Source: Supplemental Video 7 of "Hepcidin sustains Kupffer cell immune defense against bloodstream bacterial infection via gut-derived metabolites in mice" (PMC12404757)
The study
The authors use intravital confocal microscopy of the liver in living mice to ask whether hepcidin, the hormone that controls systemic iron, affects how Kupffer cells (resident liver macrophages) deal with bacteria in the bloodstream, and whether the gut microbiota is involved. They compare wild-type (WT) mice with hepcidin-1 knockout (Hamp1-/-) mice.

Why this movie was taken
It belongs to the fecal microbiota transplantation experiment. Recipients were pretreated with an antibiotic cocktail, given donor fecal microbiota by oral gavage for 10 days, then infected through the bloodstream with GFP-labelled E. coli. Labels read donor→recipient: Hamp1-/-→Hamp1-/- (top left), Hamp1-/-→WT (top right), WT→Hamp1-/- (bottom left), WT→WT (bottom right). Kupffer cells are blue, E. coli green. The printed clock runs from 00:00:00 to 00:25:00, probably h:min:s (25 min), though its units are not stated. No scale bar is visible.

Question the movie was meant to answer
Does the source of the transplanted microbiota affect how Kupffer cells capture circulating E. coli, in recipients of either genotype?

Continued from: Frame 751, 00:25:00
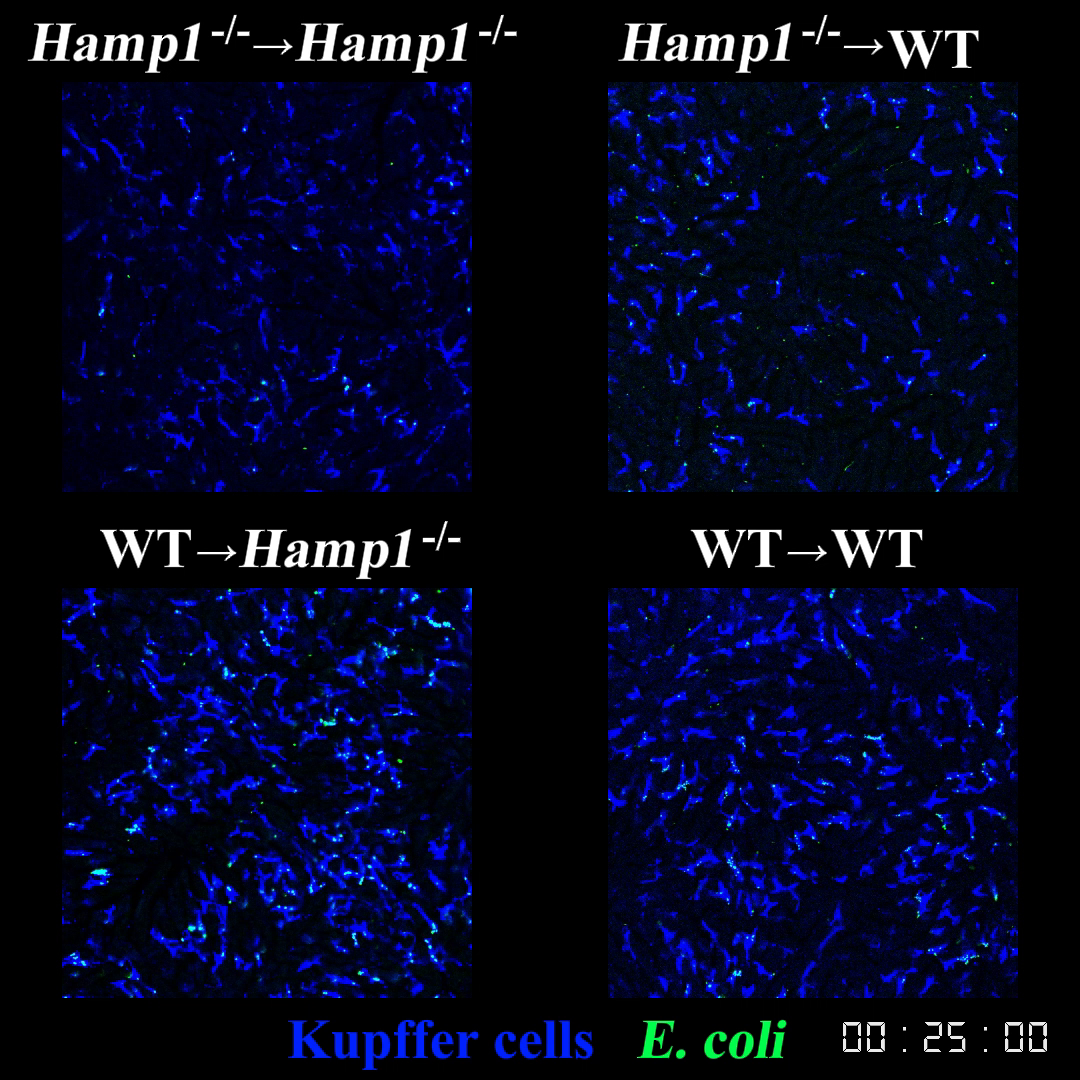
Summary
Kupffer cells are fixed traps inside liver sinusoids: blood delivers bacteria, and the macrophages bind them with little movement. At 0:00 *E. coli* are already in all four livers, with about 60 on Kupffer cells in WT→WT, 40 in WT→*Hamp1*-/- and 10–16 in the other two. Capture is fastest in the first few minutes. By 4:48 WT→*Hamp1*-/- carries heavy clusters, WT→WT many small loads, *Hamp1*-/-→WT scattered loads and *Hamp1*-/-→*Hamp1*-/- a few loaded cells.

Capture then slows but does not stop. In WT→*Hamp1*-/- it picks up again after about 8 minutes as single bacteria settle on many more cells, and bound signal reaches 2.3 times its 4:48 value before levelling at about 22 minutes. WT→WT nearly doubles and levels at about 17 minutes; the two recipients of *Hamp1*-/- microbiota gain less and level at about 15–17 minutes. Loose bacteria become rare everywhere except *Hamp1*-/-→WT, where about a dozen per scan remain. Large clusters are held firmly, but some single bacteria leave or shift, mainly in the WT recipients. The images cannot separate bound from engulfed bacteria, or show killing.

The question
Partly. In both recipient genotypes, Kupffer cells hold more *E. coli* in total after WT microbiota than after *Hamp1*-/- microbiota, and the gap widens between 4:48 and 25:00, to about eightfold in *Hamp1*-/- recipients and twofold in WT recipients. The crossed transfer WT→*Hamp1*-/- is most telling: it captures strongly without recipient hepcidin. This supports an effect of donor microbiota, probably through gut-derived signals that condition Kupffer cells.

However, Kupffer cells cover 10–11% of both WT-microbiota fields and only 4–6% of the others from 0:00. Per unit of Kupffer cell area, WT→*Hamp1*-/- holds nearly three times as much as *Hamp1*-/-→*Hamp1*-/-, but WT→WT only about a fifth more than *Hamp1*-/-→WT. Trap number, lobule region or labelling could thus explain most of the difference in WT recipients, though not the excess in WT→*Hamp1*-/-. Single fields also vary: in the study's antibiotic movie, untreated WT and *Hamp1*-/- fields end with similar load per Kupffer cell area. One field per group and unknown bacterial delivery leave the question open.

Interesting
1. Turnover on Kupffer cells follows recipient genotype, not donor. After 4:48, roughly 5–7% of cell-bound bacteria leave or shift every two minutes in both WT recipients, against under 2% in both *Hamp1*-/- recipients. Hepcidin loss might alter binding or processing, but the WT-recipient images are noisier and the gap narrows for the brightest spots. Confidence is low to moderate. Track single bacteria at higher resolution with a marker of internalization.

2. Some bacteria stay fixed without a visible Kupffer cell, and others later disappear, notably in *Hamp1*-/-→*Hamp1*-/-. Endothelium or neutrophils might hold them temporarily, or Kupffer cells may be dim or out of focus. Confidence is moderate that some are held, low about the holder. Co-label these cells and image in depth.

3. *Hamp1*-/-→*Hamp1*-/- ends with few loaded Kupffer cells yet almost no loose bacteria, falling from about 15 per scan to fewer than one, while *Hamp1*-/-→WT keeps about a dozen. Low liver capture may be offset by other organs, or delivery may have differed. Confidence is moderate for the fall, low for the cause. Culture timed blood samples and count bacteria in liver, spleen and lung.

